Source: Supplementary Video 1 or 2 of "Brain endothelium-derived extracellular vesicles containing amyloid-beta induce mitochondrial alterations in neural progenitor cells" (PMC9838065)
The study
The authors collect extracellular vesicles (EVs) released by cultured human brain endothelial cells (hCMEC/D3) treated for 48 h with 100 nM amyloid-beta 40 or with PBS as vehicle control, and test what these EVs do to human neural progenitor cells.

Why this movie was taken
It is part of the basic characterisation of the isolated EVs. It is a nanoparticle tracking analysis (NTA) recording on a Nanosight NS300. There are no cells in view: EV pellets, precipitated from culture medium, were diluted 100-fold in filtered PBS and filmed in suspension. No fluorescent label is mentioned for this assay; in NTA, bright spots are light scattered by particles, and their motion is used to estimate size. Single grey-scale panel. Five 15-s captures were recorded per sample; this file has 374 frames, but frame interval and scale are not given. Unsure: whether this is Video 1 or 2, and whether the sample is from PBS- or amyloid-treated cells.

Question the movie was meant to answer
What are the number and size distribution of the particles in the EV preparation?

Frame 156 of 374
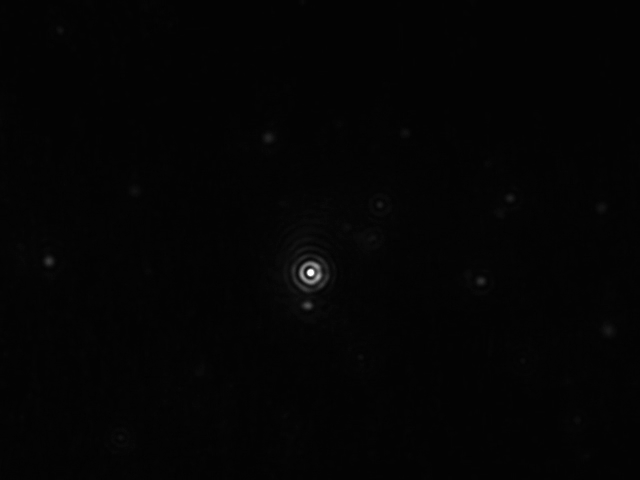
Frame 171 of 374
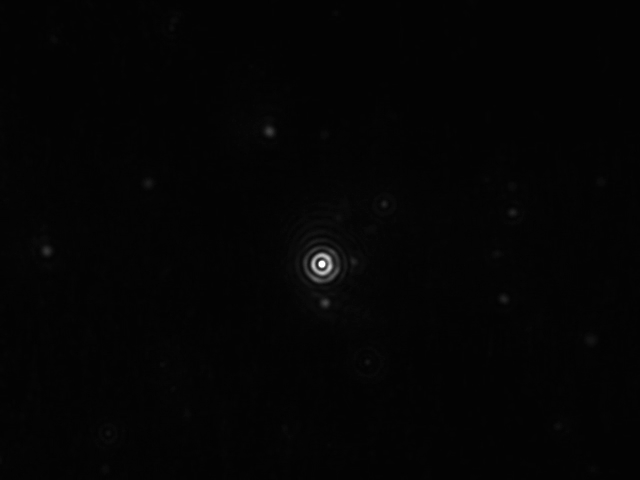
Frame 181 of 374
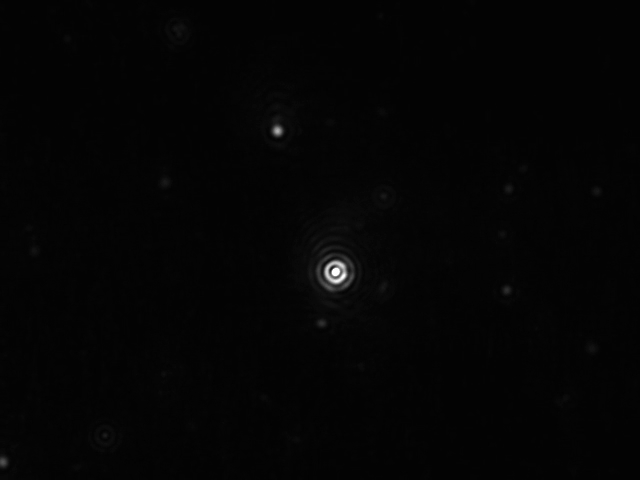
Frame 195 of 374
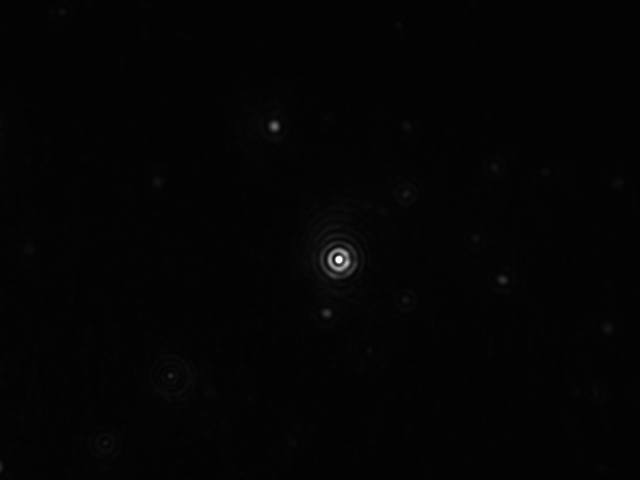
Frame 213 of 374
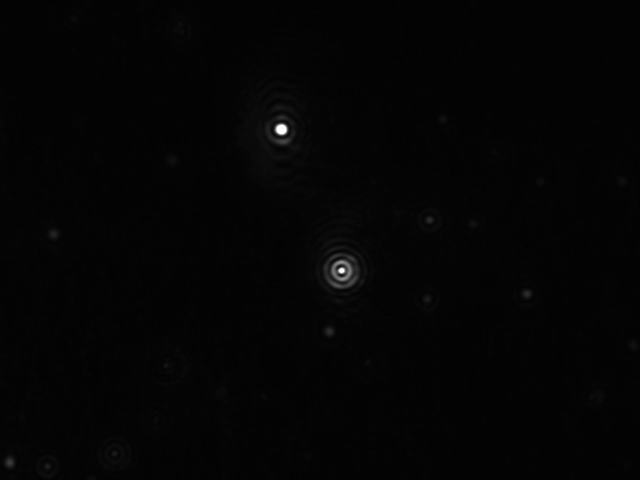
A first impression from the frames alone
The slow, flickering scatterers also lag the shared flow, so wall proximity or depth may mimic large size. Seen (rough contact-sheet positions): between frames 156 and 318 faint particles on both flanks, the faint one approaching the second-brightest, and the brightest particle all advance in the flow direction by roughly 14-19% of the field width. The second-brightest advances only about 4%. The upper-edge scatterer advances about 7% (to frame 307). Established: a uniform current carries small free particles equally whatever their size, while flow and diffusion both fall near a wall. Inference: lagging the flow as well as diffusing slowly suggests these two lie in slower fluid, perhaps near a surface, or are weakly held. The fourfold apparent diameter in the summary could then be partly hydrodynamic hindrance. Chance Brownian steps are less able to explain a lag in a slow diffuser, but flow varying across the field could.

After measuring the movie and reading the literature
Lag of slow particles not established
One slow, flickering particle trails the current in one hand-picked stretch of the film, but random jiggling can account for it, and none of eight slow particles in the sister film clearly lags its neighbours.

What cannot be tested comes first: neither film records distance to a wall, so the proposed cause has no direct test.

The film shows endothelial vesicles drifting and jiggling in buffer. The first reader saw two flickering scatterers trail the current and suggested that slow fluid near a wall makes them look large.

The displacements were read correctly. Between frames 156 and 318 the second-brightest scatterer advances 4.2% of the field, the brightest 15.4% and the upper-edge one about 7%. The contrast with one uniform stream fails: other particles range from backwards to 25%, as random wandering alone spreads a typical vesicle by about 6%. Against 18 other tracks the second-brightest lies 2.1 standard errors low with Brownian error, 1.4 with the spread between tracks. The window is also where drift was strongest. Allowing for window choice, a freely carried particle lags this much about 8% of the time.

Some measurements speak for a lag. The second-brightest is low in all six overlapping windows, and five tracks within 150 px move at 0.65+/-0.17 px/frame against its 0.17+/-0.12. A modest local lag of this one particle therefore remains possible. The upper-edge scatterer is within about one error of fitted flow, though its track is intermittent.

The sister film has a stronger current. There 0 of 8 slow tracks lag by more than two errors, 5 of 8 fall below ambient speed, and the pooled ratio is 0.98+/-0.07. The five slowest give 0.89+/-0.08, 4 of 5 below ambient, so a lag of some 10% is not excluded. A lag as large as the one proposed would have been caught: imposing a ratio of 0.37 returns 0.35+/-0.07, with 6 of 8 tracks flagged.

Slow diffusion of the second-brightest is seen: 1.1-1.5 px2/frame against 4-5 for many others. Its cause is inferred. Wall hindrance this strong would need a nanometre gap throughout the film (lubrication theory), and the mean-square displacement shows no plateau. A larger vesicle or aggregate is simpler, but a mobile tether is not excluded.

The paper shows only size distributions (Figure 1); its supplement has nothing on tracking. Drift and its subtraction in this method are known, and drift and diffusion have been separated for tethered vesicles. What remains is an unproven lag of one particle; as a property of slow, flickering particles it is not established.

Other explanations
1. Locally slower fluid at its depth or place, normal drag (about 18%; can add to the best). For: local neighbours faster (0.65+/-0.17 against 0.17+/-0.12) and excess spread between tracks. Against: worst-window choice; slower fluid alone would not lower D. Depth untested.
2. Wall hindrance mimicking size (about 3%). For: low D with low drift in one particle. Against: by standard lubrication theory (established; my estimate) a 3.5-fold slowing needs a gap near 1% of the radius, about 1 nm, for 374 frames in an object that wanders freely; its ring metric, 2.32, is like those of fast tracks 2, 8, 10, 11 (2.17-2.34), a crude depth proxy. The Dx, Dy difference (1.11, 1.40) was not tested for significance.
3. Weakly held (about 3%). For: low D and drift. Against: MSD per lag has no plateau (1.46, 1.34, 1.42, 1.21, 0.92, 1.2 at lags 1, 5, 20, 40, 80, 120). A laterally mobile tether is not excluded.
4. Tracking, edge or editing artefact (about 1% for the second-brightest): no duplicated frames, largest step 6 px. More plausible for the upper-edge one, usable in 148 of 374 frames.

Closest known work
Nearest: PMC8478152 (opened by keyword): laser-induced convection in NTA; in-plane bulk drift is subtracted before sizing, out-of-plane flow shortens tracks and broadens sizes. Same: current beneath Brownian motion. Differs: no per-particle lag or wall claim. PMC3760643 (opened by keyword): EV NTA protocol; says drift should not occur in normal use, names air bubbles and leaks as causes, notes software correction, and advises focusing without diffraction rings. Differs: no drift-diffusion comparison. PMC5036154 (opened by keyword): separates drift from diffusion for individual bilayer-linked vesicles; differs in deliberate tethering and imposed flow. PMC8517973 (abstract only): liposome drift and diffusion on a membrane. Left as new: only an unproven lag of one particle.

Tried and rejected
Six windows; constant, linear, quadratic leave-one-out flow fields; drift against D, ring pattern, flicker and brightness (in Video 1 brightness rho 0.25, p 0.09; most flickering quarter at 1.03+/-0.07); MSD to lag 120; injected lags 0.37, 0.5, 0.7 recovered as 0.35, 0.48, 0.68; slow-group cut-offs 1.5, 1.8, 2.2, 2.6, 3.0 giving 0.89, 0.89, 0.98, 0.94, 0.96, so the headline 0.98 is the most favourable to me. Video 1 raw x-speed of slow tracks is lower (0.30 against 0.46), vanishing after a position fit (residual -0.04+/-0.04), a check. Main film fast tracks: 1.03+/-0.20 in window, 0.88+/-0.18 whole. Broken ring tracks of the brightest were replaced by a radial-symmetry tracker. My earlier remark that outliers 20, 28, 30 are all fast was wrong: 28 is slow (D 1.87) and 20 intermediate. Power in the main film is weak: a stationary D = 1.2 particle would lie only about 3 SE below flow.

